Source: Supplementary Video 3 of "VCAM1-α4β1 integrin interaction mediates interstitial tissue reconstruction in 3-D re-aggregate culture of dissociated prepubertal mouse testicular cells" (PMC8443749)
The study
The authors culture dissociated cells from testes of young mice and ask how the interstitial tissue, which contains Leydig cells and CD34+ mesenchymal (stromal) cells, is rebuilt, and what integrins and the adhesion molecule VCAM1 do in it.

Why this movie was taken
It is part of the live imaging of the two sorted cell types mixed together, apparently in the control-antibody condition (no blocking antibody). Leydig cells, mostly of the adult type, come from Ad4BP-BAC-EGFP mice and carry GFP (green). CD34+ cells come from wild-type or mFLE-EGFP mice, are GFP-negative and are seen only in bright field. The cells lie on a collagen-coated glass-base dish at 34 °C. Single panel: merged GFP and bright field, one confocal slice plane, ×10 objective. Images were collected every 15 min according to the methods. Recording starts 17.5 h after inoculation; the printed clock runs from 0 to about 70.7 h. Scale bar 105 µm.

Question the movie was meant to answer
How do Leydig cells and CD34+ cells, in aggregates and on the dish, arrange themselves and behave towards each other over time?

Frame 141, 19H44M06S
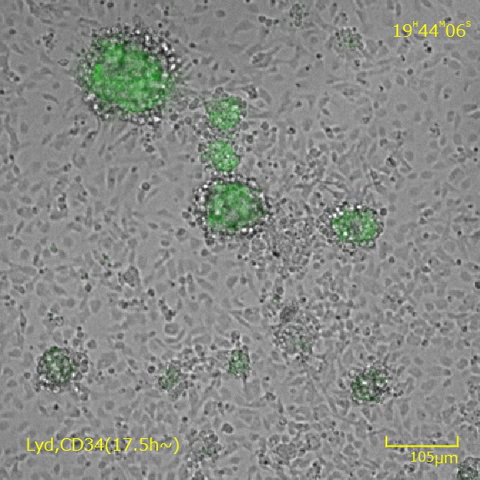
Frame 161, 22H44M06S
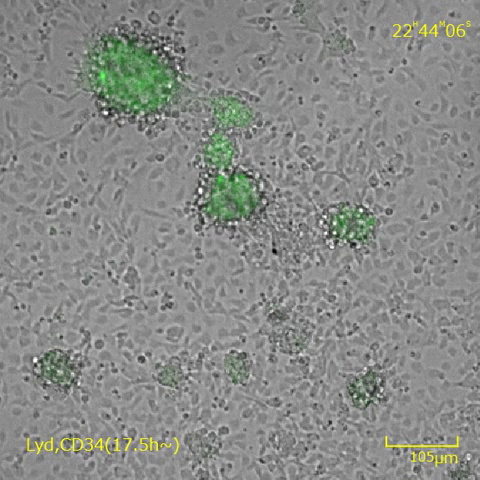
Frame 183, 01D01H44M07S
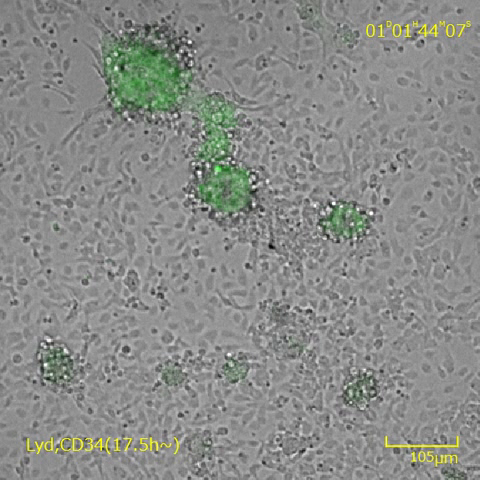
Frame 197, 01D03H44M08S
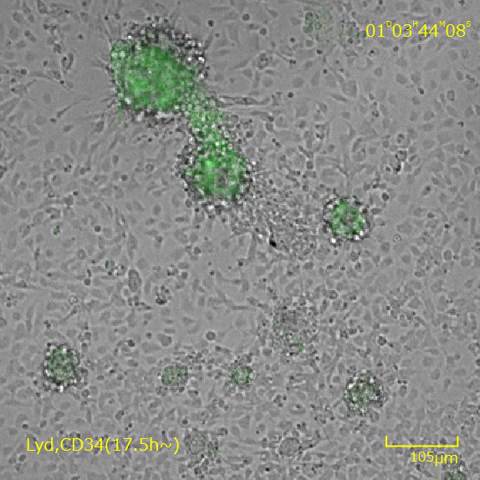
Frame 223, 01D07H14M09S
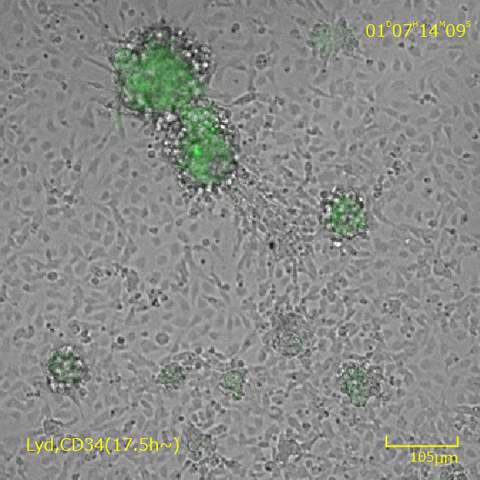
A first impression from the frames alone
Long-touching aggregates become able to fuse within a few hours, at several junctions nearly together. Frames: Leydig cores lie within a rim's thickness of each other for about a day without merging. Then, from roughly 24 to 28 h on the clock (about 42–46 h after plating), GFP becomes continuous at the upper–middle junction, the largest–upper bridge and the middle–lower junction. Proximity alone was therefore not limiting. Inference: either one mechanical trigger (bridge contraction plus rear release) pushed everything together, or the Leydig cells or their rims changed state, for example by recovering surface adhesion molecules after dissociation, losing the rim barrier, or depositing matrix. Near-simultaneity in one connected chain cannot separate these, and this is a single example.

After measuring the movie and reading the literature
Aggregates joined as gaps closed, not after waiting
Four clumps of testis cells joined into one chain over about four hours, but only after the gaps between them had narrowed, so nothing here shows that clumps already touching suddenly became able to fuse.

The chain does become one body in a few hours, but it was not waiting in contact, and why it joined then remains untested. The first reader saw four Leydig-cell aggregates, rimmed by CD34+ cells, become continuous in GFP at 24-28 h and proposed that long-touching aggregates had become able to fuse. Deciding the cause would need z-stacks, a cut bridge, or pairs placed in contact at set ages; none exists here.

The joining itself is real, at three of three junctions in one chain. A connection score passes half at 23.4 h (upper-middle), 23.8 h (middle-lower, with a dip until 25.9 h) and 26.9 h (largest-upper). Only 142 distinct images exist, 30 min apart.

The premise fails at all three. The largest and upper cores were 50-60 µm apart or more until 23 h. Upper and middle were 20-38 µm apart and drew nearer over about ten hours. Middle and lower were already partly joined at 3-5 h, parted, and joined again; depth overlap could explain the early contact.

I first took the shortening bridge as the cause of all three, which a test of order does not support. Automatic tracking shows the upper-middle and middle-lower distances falling from about 80 to 57-60 µm before 23.4 h, as the lower aggregate moves up the chain, while the largest-upper distance stays near 146 µm until 24.4 h. The bridge then shortens. So it fits one of three junctions, and what moved the others is unknown.

A change with culture age is therefore not excluded. The other four movies last 24 h and cannot show a 42 h event. In Video 5 one pair that begins separate joins by about 14 h, while another stays touching and unjoined to 24 h, both under integrin antibodies. Pairs in Videos 2 and 4 become more connected early, but their scores rise and fall, and the Video 4 pair was connected when first scored. These are loose young clumps.

The paper already reports this coalescence: Figure 4C shows the same chain, and the text says that linked processes shorten and the aggregates merge. Supplementary Figure S3 shows no fusion. The authors' review repeats the account, and contracting cables that merge aggregates are known in tumour cells. What is added is the order of three joinings in one chain, which mainly corrects the first reading.

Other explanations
1. Change of cells or rim with culture age, helping touching cores to fuse: about 20%. For: 3 of 3 junctions close within 4 h in no order that one bridge explains; middle-lower was near (about 14-24 µm) for hours unjoined; Video 5 pair A-B stays in rim contact with score 0.13-0.35 from 5.6 to 24 h. Against: middle-lower was partly joined at 3-5 h. Earlier joining elsewhere is weak evidence against: Video 5 B-C is the clean case (0.03 at 0.1 h, 0.40 at 4.0 h, 1.04 at 13.9 h), under integrin antibodies. Video 4 top-left is not clean: already 0.55-0.71 at 6.9-8.3 h, 0.37 at 9.7 h, 1.00 at 16.7 h. Video 2 bottom-left is not monotonic: 0.29, 0.99, 0.35, 0.74 between 6.9 and 12.1 h. All are looser, still-rounding clumps and do not test mature rimmed aggregates.
2. Out-of-slice contact: about 5%; cannot be excluded for middle-lower, whose early score could be overlap in depth.
3. Brightness, bleaching or repeated frames: under 1%.

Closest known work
Nearest: PMC8443749 (source, opened): same chain, same coalescence, with shortening processes. Left as new is only the timing and order of three junctions in one chain.
PMC9455925 (authors' review, passages opened): reuses Fig. 4C1-C3 with the same account.
PMC5338862 (melanoma, passages opened): facilitator cells form cables that contract and pull smaller into larger aggregates; breast lines only after about 100 h. Differs: tumour cells in 3D gel; delay tied to late facilitator cells.
PMC9461702 (passages opened): cartilage spheroids of days 1-21 all fused on contact.
PMC7387529 (passages opened): fusion rate depends on cell type; no late switch in what I read.

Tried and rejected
My own first reading, that one shortening bridge pulled all junctions closed, was tested by order and rejected for 2 of 3. Age threshold: not seen in other movies, but they are a weak test. Bleaching, display and drift: do not explain the joining. The separated bottom pair shows the score is clean but, being out of contact, cannot test competence. Automatic tracks after about 25 h were discarded because middle and lower windows merged. Searches found no direct match among the openings read.

